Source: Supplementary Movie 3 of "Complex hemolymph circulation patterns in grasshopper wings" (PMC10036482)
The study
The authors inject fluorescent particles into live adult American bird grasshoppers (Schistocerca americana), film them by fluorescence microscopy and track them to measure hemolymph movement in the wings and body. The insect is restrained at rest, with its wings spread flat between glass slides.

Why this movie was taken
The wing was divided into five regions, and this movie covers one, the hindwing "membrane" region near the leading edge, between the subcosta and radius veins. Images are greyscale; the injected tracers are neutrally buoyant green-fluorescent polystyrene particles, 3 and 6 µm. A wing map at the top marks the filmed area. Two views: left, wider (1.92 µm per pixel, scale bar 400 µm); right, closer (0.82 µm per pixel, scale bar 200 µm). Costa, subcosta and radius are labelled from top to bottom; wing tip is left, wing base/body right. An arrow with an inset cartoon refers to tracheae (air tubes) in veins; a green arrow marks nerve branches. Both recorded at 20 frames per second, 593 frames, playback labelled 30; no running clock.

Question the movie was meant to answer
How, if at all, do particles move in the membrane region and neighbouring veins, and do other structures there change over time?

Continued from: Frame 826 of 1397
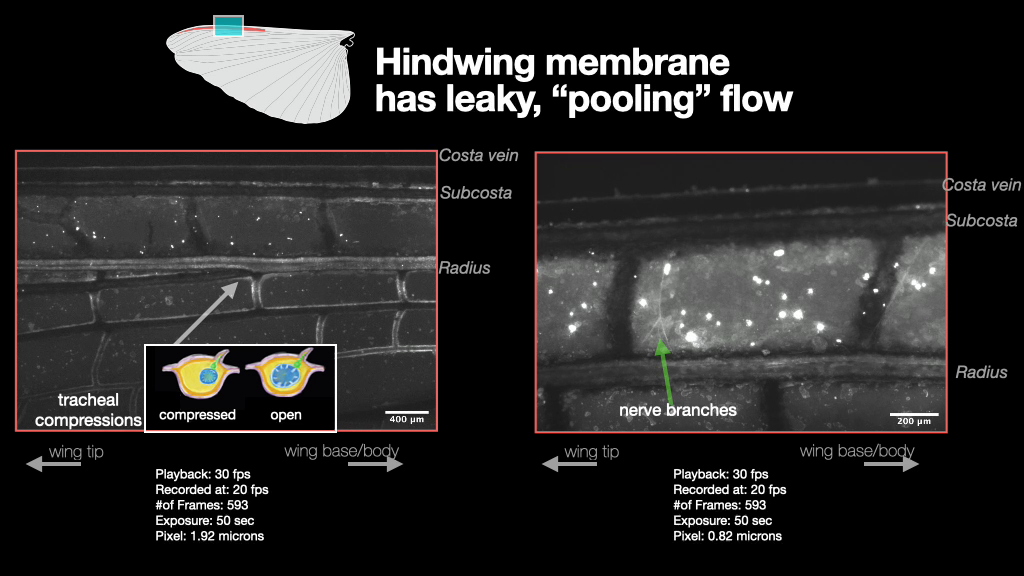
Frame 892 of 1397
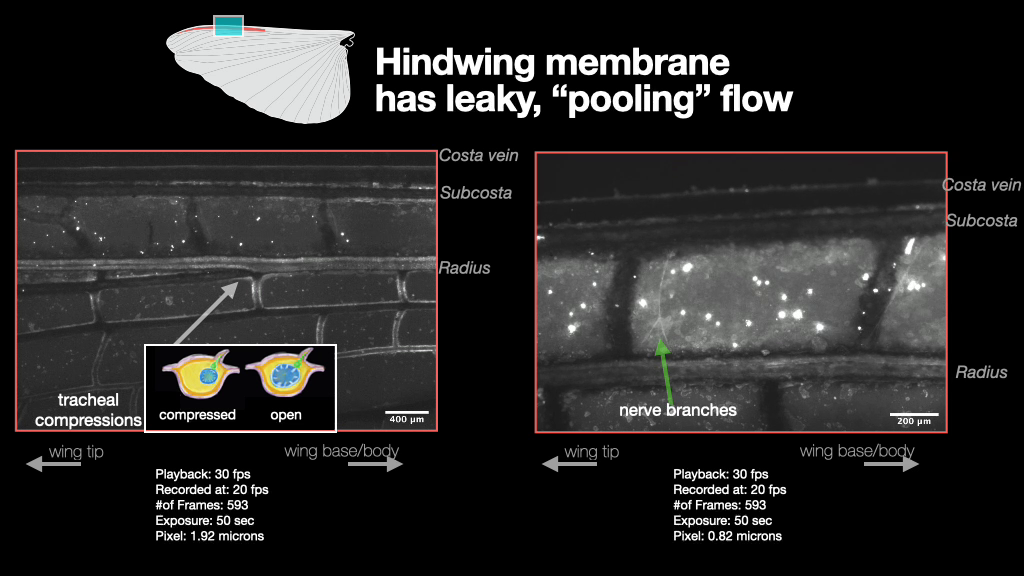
Hemolymph drains two clumps through the corner beside the nerve in the close view. This is replayed material. The nerve clump vanishes from the sinus as a streak appears in the subcosta. The subcosta-margin clump then runs about 420 µm to the same corner and vanishes, followed by a second streak. If each streak is one tracer group, both travel baseward at about 1.3 mm/s at first, slowing to roughly 0.7 mm/s, though the sampled frames miss the exact crossings.

The radius clump heads subcosta-ward along the nerve, nearly stalls, then resumes and veers slightly baseward around the next tissue jolt. At that jolt a bright tracer that had drifted into the subcosta from the tip turns round and starts back tipward, so the vein reverses with the pulse. A small tracer on the radius margin slows and almost stops as the clump restarts, which points to local resistance.

In the wide view the tracheae reopen from their third compression and stay open. Tracers there recoil baseward, one by more than 500 µm, then creep. Most mid-panel tracers stay trapped.

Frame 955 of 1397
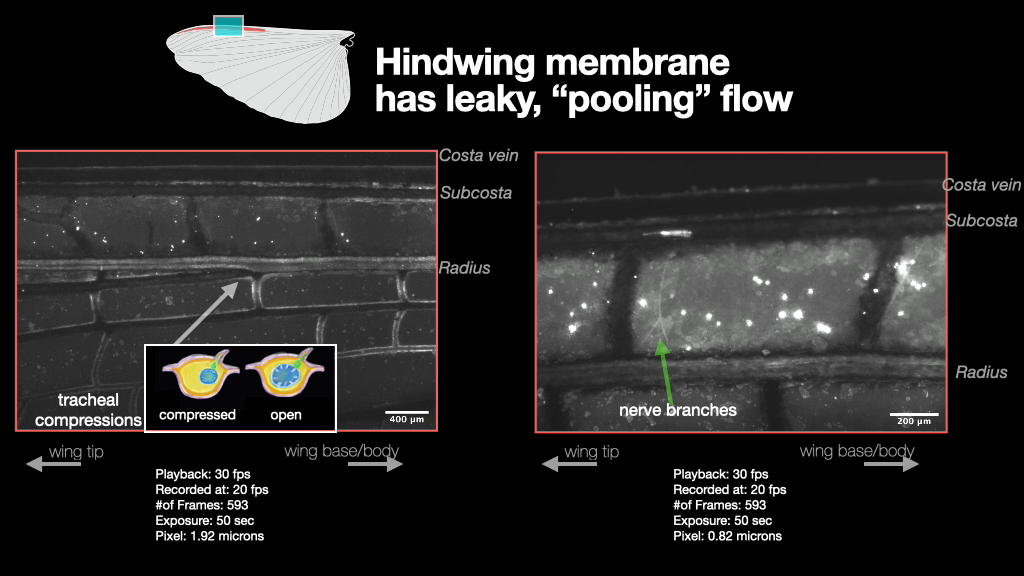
Hemolymph in the subcosta reverses with the pulse. In this replayed close view, a bright tracer carried out of sight tipward by the last jolt returns and moves baseward past the nerve, unevenly and at up to about 0.5 mm/s. Around the next jolt, about 3 s after the previous one, the vein turns again: a tracer well past the nerve drifts about 400 µm back tipward, if it is the same tracer throughout. Such tracers come from farther out in the vein, so streaks alone do not prove sinus drainage.

Before that second reversal, the radius clump creeps to the corner beside the nerve and leaves as faster streaks pass baseward, supporting that outlet. The sinus here shows no matching reversal: one tracer stalls near the nerve's base, while another creeps about 150 µm from the crossvein and lodges against a stationary clump. High resistance may damp the oscillation. A new clump gathers beside the crossvein in the basal panel.

In the wide view the tracheae compress a fourth time and reopen within a second. Tracers in the sinus and in the radius are nudged about 75–130 µm tipward and then return.

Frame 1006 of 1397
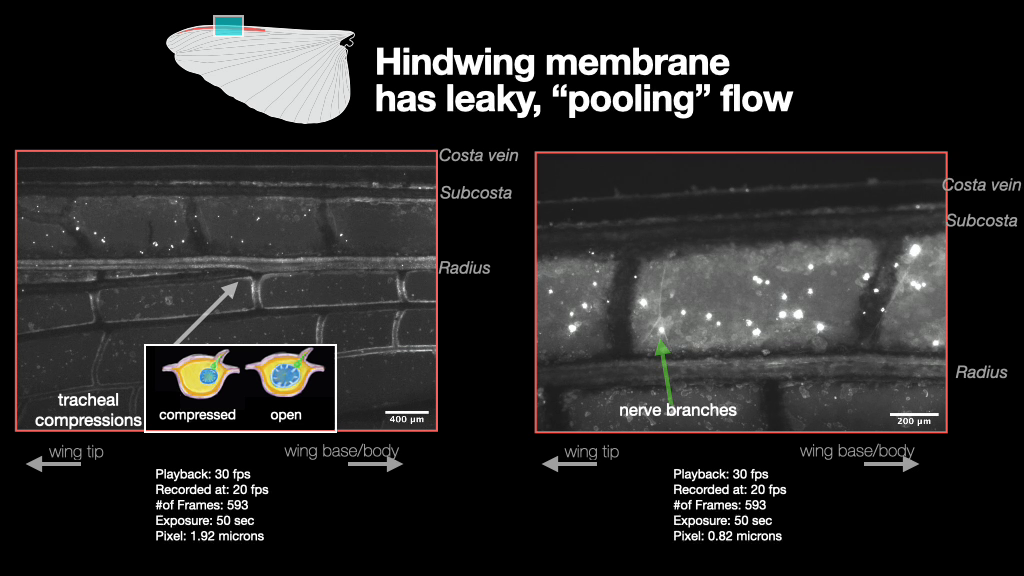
Hemolymph in the close-view subcosta swings back toward the body after its brief reversal. If the bright tracer near the nerve is the same one seen twice farther along the vein, it covers about 1 mm baseward in under a second, then is gone. This fits tidal flow with a net baseward drift, although a second tracer could explain it.

The sinus keeps creeping tipward in this replay of frames 358–517. A clump on the radius margin splits: one part stays fixed while the other travels about 260 µm, fastest midway and not at release, then slows. A tracer from the crossvein's subcosta end slows progressively over about 215 µm, and another stops at the nerve fork. All are slow by the end, as before other pulses, but their timing differs, so waning pressure and local trapping probably combine. In the basal panel, the clump compacts and shifts slightly toward the subcosta, and a new tracer appears along the radius margin.

In the wide view a fifth tracheal compression is under way at the end. With it, a tracer inside the radius is driven about 275 µm tipward and one in the sinus about 190 µm.

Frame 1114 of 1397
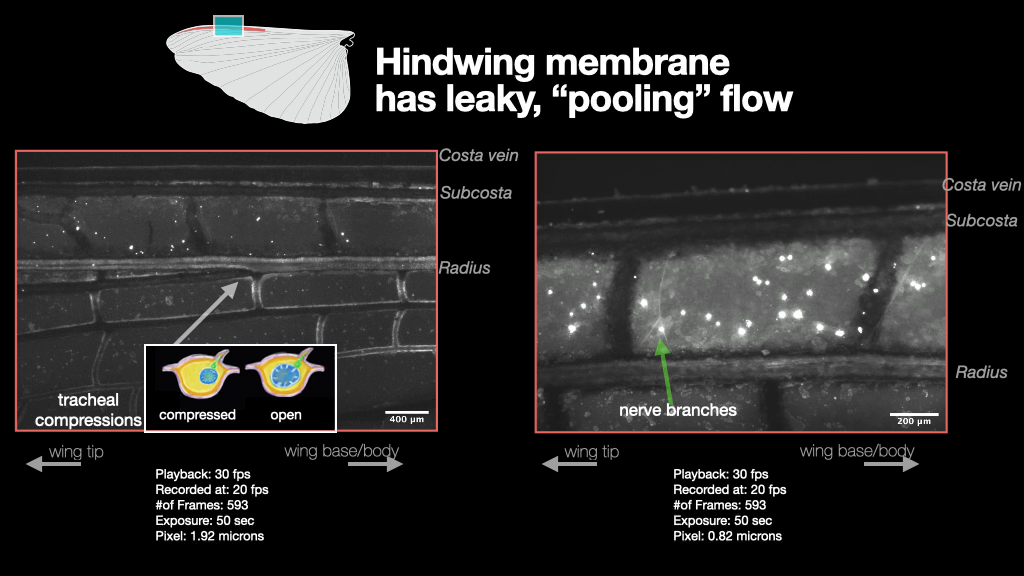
The wide-view sinus shows how a tidal pulse gives net transport. When the tracheae reopen from the fifth compression, a sinus tracer returns about 290 µm baseward after a 190 µm tipward kick. At the sixth compression it is kicked about 240 µm tipward, then runs some 540 µm baseward. A tracer inside the radius goes about 270 µm tipward and comes almost exactly back, so the sinus ratchets baseward while that tracer merely oscillates.

In the close view, tracers pass tipward from the basal panel through the crossvein at both ends, replaying the transfers up to frame 517. On the radius side, a tracer creeps to the crossvein, then covers about 130 µm in just under a second to appear inside it. One then emerges in the main panel while another lingers at the exit. On the subcosta side, a jolt drives the basal clump along the crossvein, where it splits: one part lodges, the other disappears at the subcosta end.

Two tracers on the subcosta margin run about 120–150 µm as the radius tracer speeds up, and all three then slow together, as a shared pulse would predict. A stationary tracer nearby still points to local trapping.

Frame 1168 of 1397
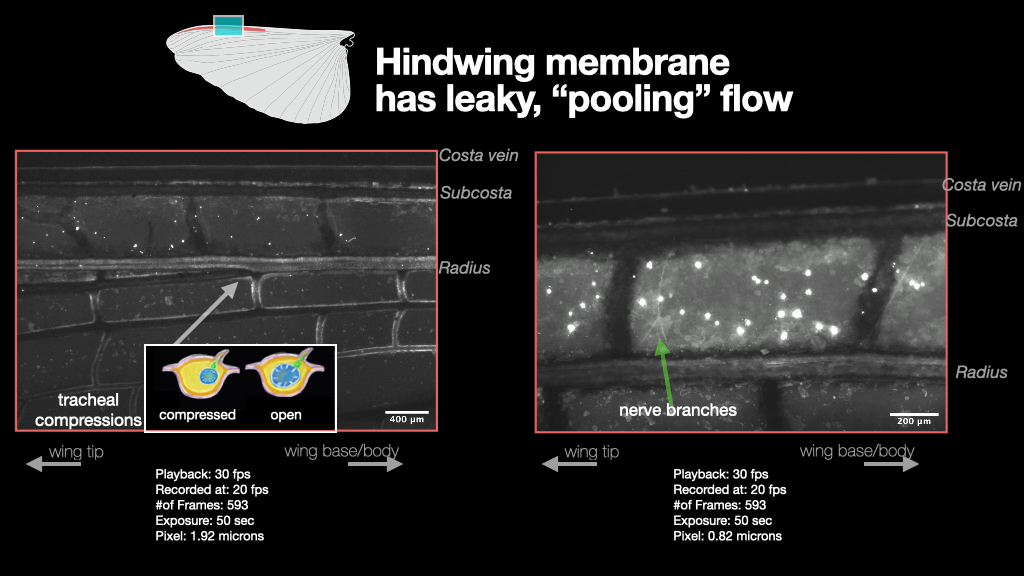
In the close view, hemolymph drains to the subcosta and is then partly drawn back, in the replay leading up to frame 586. A tracer on the subcosta margin accelerates about 440 µm to the corner beside the nerve, enters the vein and drifts baseward. The nerve-fork tracer takes its largest step toward the subcosta as this one moves fastest, favouring a shared pressure pulse.

A faint tracer between the costa and subcosta drifts about 300 µm baseward, then back tipward by about 200 µm. With that reversal, the tracer that had left turns round in the subcosta and re-enters the sinus at the outlet corner: this is backflow through the opening, so particles cycle between vein and membrane. Meanwhile the lagging margin tracer stalls short of the nerve.

On the radius margin, one tracer joins the fixed clump, a tracer emerges tipward, and another creeps up behind, so capture and release continue without visible reversal. In the wide view, tracers drift baseward until a seventh tracheal compression begins at the end and starts to drive them tipward.

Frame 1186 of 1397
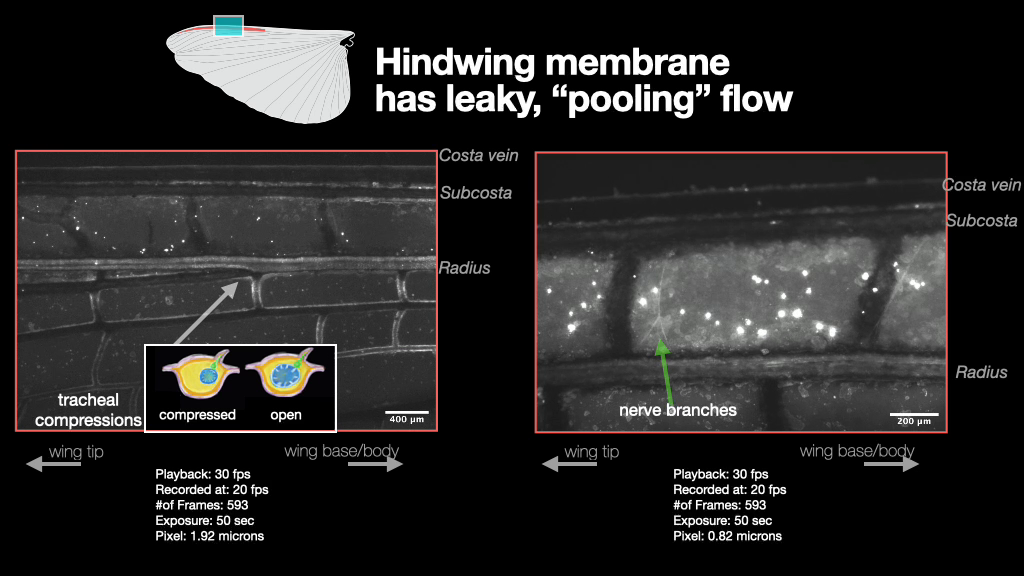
Hemolymph swings back toward the body and flushes two tracers out of the sinus in quick succession through the corner beside the nerve. This is the replay of the close recording's last second. A faint tracer between costa and subcosta first shifts about 65 µm tipward, then runs several hundred µm baseward.

As that baseward swing begins, the corner tracer, which backflow had just returned to the sinus, becomes a streak pointing into the subcosta and then appears in the vein. The lagging margin tracer creeps, accelerates and follows about 0.15 s later. Both then travel baseward at roughly 1.5–2 mm/s. The shared timing suggests that the recoil of a body pulse draws fluid through a local opening, although the pump is unseen. Mid-panel and nerve-side tracers barely move, so the effect is strongest near the outlet.

The wide view, a separate recording, shows the same tipward-then-baseward sequence with the tracheae visible. The seventh compression peaks, a tracer inside the radius reaches about 240 µm tipward of its rest position, and as the tracheae reopen it returns baseward within half a second.

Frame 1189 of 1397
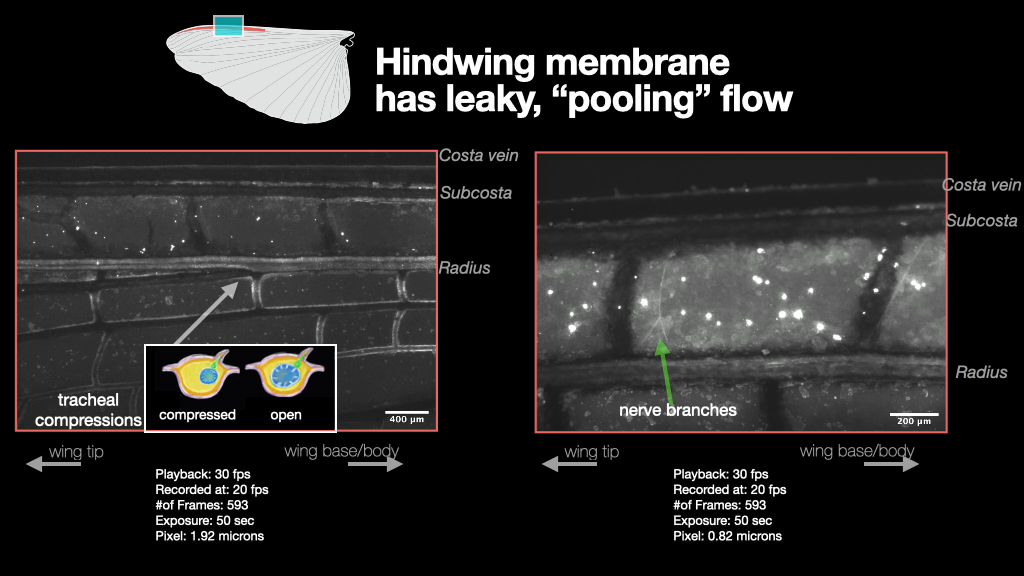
The hemolymph did not move these tracers: the close-view recording has restarted again. Tracers throughout that sinus change places together, including clumps that had been resting, and the two in the subcosta vanish at the same instant. This comes one recording length after the first jump. The wide view runs on without a break, so only the close view is replayed here. The close view's outlet exits, jolts and reversals all come from one recording of about 30 s; its replays add nothing, but within that recording the jolts recur about every 3–4.5 s.

The jump again sets the end state beside the start. Most mid-panel tracers and several in the basal crossvein match closely, so they were held throughout. Two radius-margin clumps and a mid-panel tracer near the subcosta margin are present only at the end, so the sinus was still capturing tracers. My repeated "mid-panel tracers stay trapped" was thus too static, because at least one arrived during the recording. The wide-view tracheae stay open across this moment.

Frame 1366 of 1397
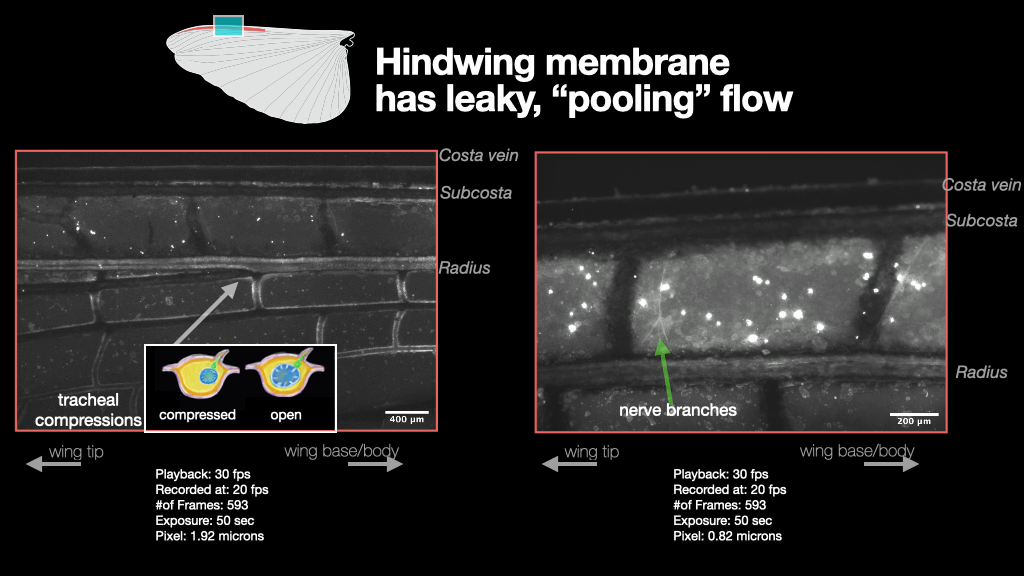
Hemolymph flow in the close-view sinus slackens and then surges with the pulse. This is a third showing of its first 9 s, so nothing there is new. After running about 250 µm tipward, the radius clump slows to a creep of about 30 µm, while a basal-panel clump stretches beside the crossvein and hardly advances. After the next tissue jolt the radius clump turns along the nerve toward the subcosta, the basal clump disappears as one appears in the main panel, and a replacement approaches along the radius margin.

Local paths still matter: the subcosta clump runs fastest as the radius clump slows, then disappears near the outlet. A smaller subcosta-margin tracer had already left by that corner ahead of it. The replacement later covers the same radius-margin stretch at about the first clump's speed, suggesting a persistent low-resistance lane.

The wide view finishes its recording with tracers running baseward, then restarts and repeats its first two tracheal compressions, each with its tipward kick. Its one full pass held seven compressions, 3–5 s apart, so the pulse is a sustained rhythm and not an isolated event.

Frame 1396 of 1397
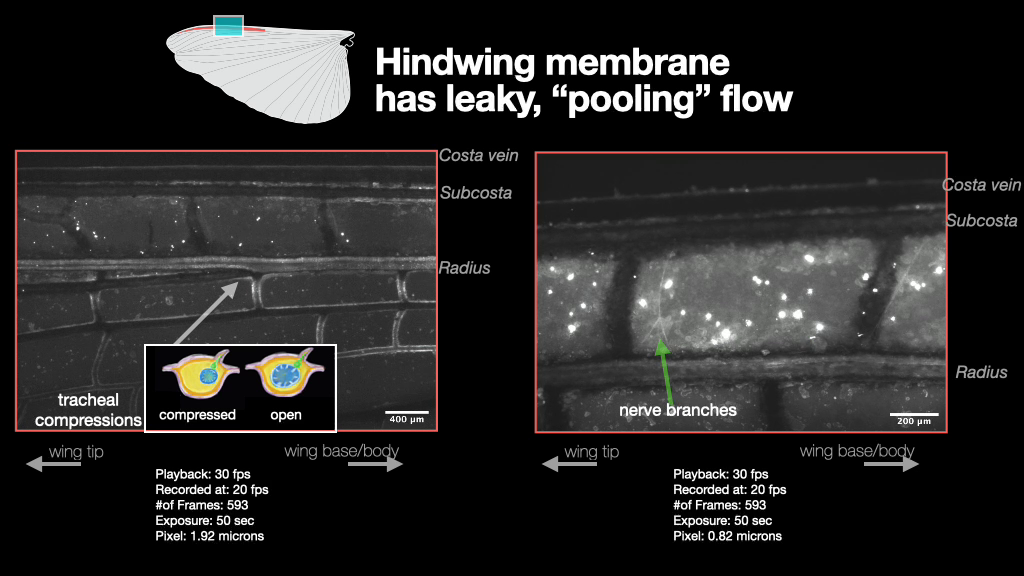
Hemolymph in the close-view sinus slackens almost to a standstill and then pushes forward again. This is the third showing of the transfers in frames 178–214, so it adds no new events. The subcosta-margin clump covers about 245 µm tipward, fastest at the start. It slows to about 10 µm over a quarter of a second, then moves roughly 30 µm in the next. The radius clump travels about 110 µm and pauses in the same interval, as does the smaller tracer that has just slipped past it.

The tracer from the basal crossvein makes its biggest advance, about 75 µm, as the clumps resume, while streaks appear at both ends of the crossvein. My frame 805 note stressed its speeding up as the others slowed, but its fastest step fits the renewed push. The resumption comes as a tissue jolt begins, so a pulsed pressure modified by local resistance probably explains this best. Most mid-panel tracers stay put. In the wide view the tracheae have just reopened and stay open, repeating the recoil after the second compression.

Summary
Hemolymph perfuses the hindwing membrane as a shallow sinus between the cuticle layers, driven by a slow pulse. In the close view it enters through crossveins, creeps tipward along both panel margins and drains into the subcosta at a corner beside the nerve; tracers also come back through that corner. Bulk flow and reversible adhesion together explain the "pooling".

Each view holds about 30 s of its own recording. The close view plays from the start and repeats near frames 595 and 1189. The wide view is a still until about frame 655, plays once, and restarts near 1249. In the close view the tissue jolts at about 1.7, 6, 10, 14.5, 17.5, 21 and 25.5 s, probably again near 28.5 s. Margin tracers are slow around a jolt and on average fastest about 2 s after it. Tracers in the veins turn tipward at several jolts, then run baseward. In the wide view tracheae compress seven times, 3–5 s apart, each for a little under a second. Tracers then jump up to about 300 µm tipward and recoil, in the sinus usually farther baseward than they came.

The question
Particles leave the veins and move unevenly through the membrane (frames 178–241 and 358–592), while many stay trapped (compare frames 1 and 517). Exchange runs both ways: at frames 550–592 one tracer goes out, is drawn back and leaves again. The subcosta flows faster, net baseward, but tidally (frames 289–298 and 346–358).

Other structures do change. The tracheae compress rhythmically (near frames 694, 766, 829, 910, 1006, 1093 and 1171), in step with tipward surges in the same view. The nerve stays in place. Net sinus flow differs between views, tipward in the close one and baseward along the radius in the wide one, so direction is probably local. The views cannot be aligned in time, so the close-view jolts are only likely to be the same pulse.

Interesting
1. Tracheal compression and tipward surge begin together, within 0.15 s. Hemolymph pressure may squeeze the tracheae, or shrinking tracheae may make room for hemolymph, as in moth wings with tidal flow [PMC8444497]. The coupling is well supported; its direction is not. The rhythm, about 0.25 Hz, is slower than the 0.8–1.0 Hz heart and abdominal tracheal pulsations in this species [PMC2672055], so a slow ventilatory or abdominal pump is a guess. Filming abdomen, wing hearts and tracheae together, with spiracles sealed or open, would test it.

2. A symmetric-looking pulse gives net transport in the sinus, while a tracer inside the radius only oscillates. Unequal resistance of the inlets and outlets could rectify the flow. Confidence is moderate. Tracking more panels over many pulses, with sections or micro-CT of the outlet corner, would test it.

3. Clumps form, split and release, while a small tracer slips past a larger clump. Adhesion, perhaps to epidermis or hemocytes, or narrow gaps could sort particles by size. Reversible capture is well supported; its mechanism is not. Coated beads of graded sizes, hemocyte labelling and wings not pressed between slides would separate these possibilities.

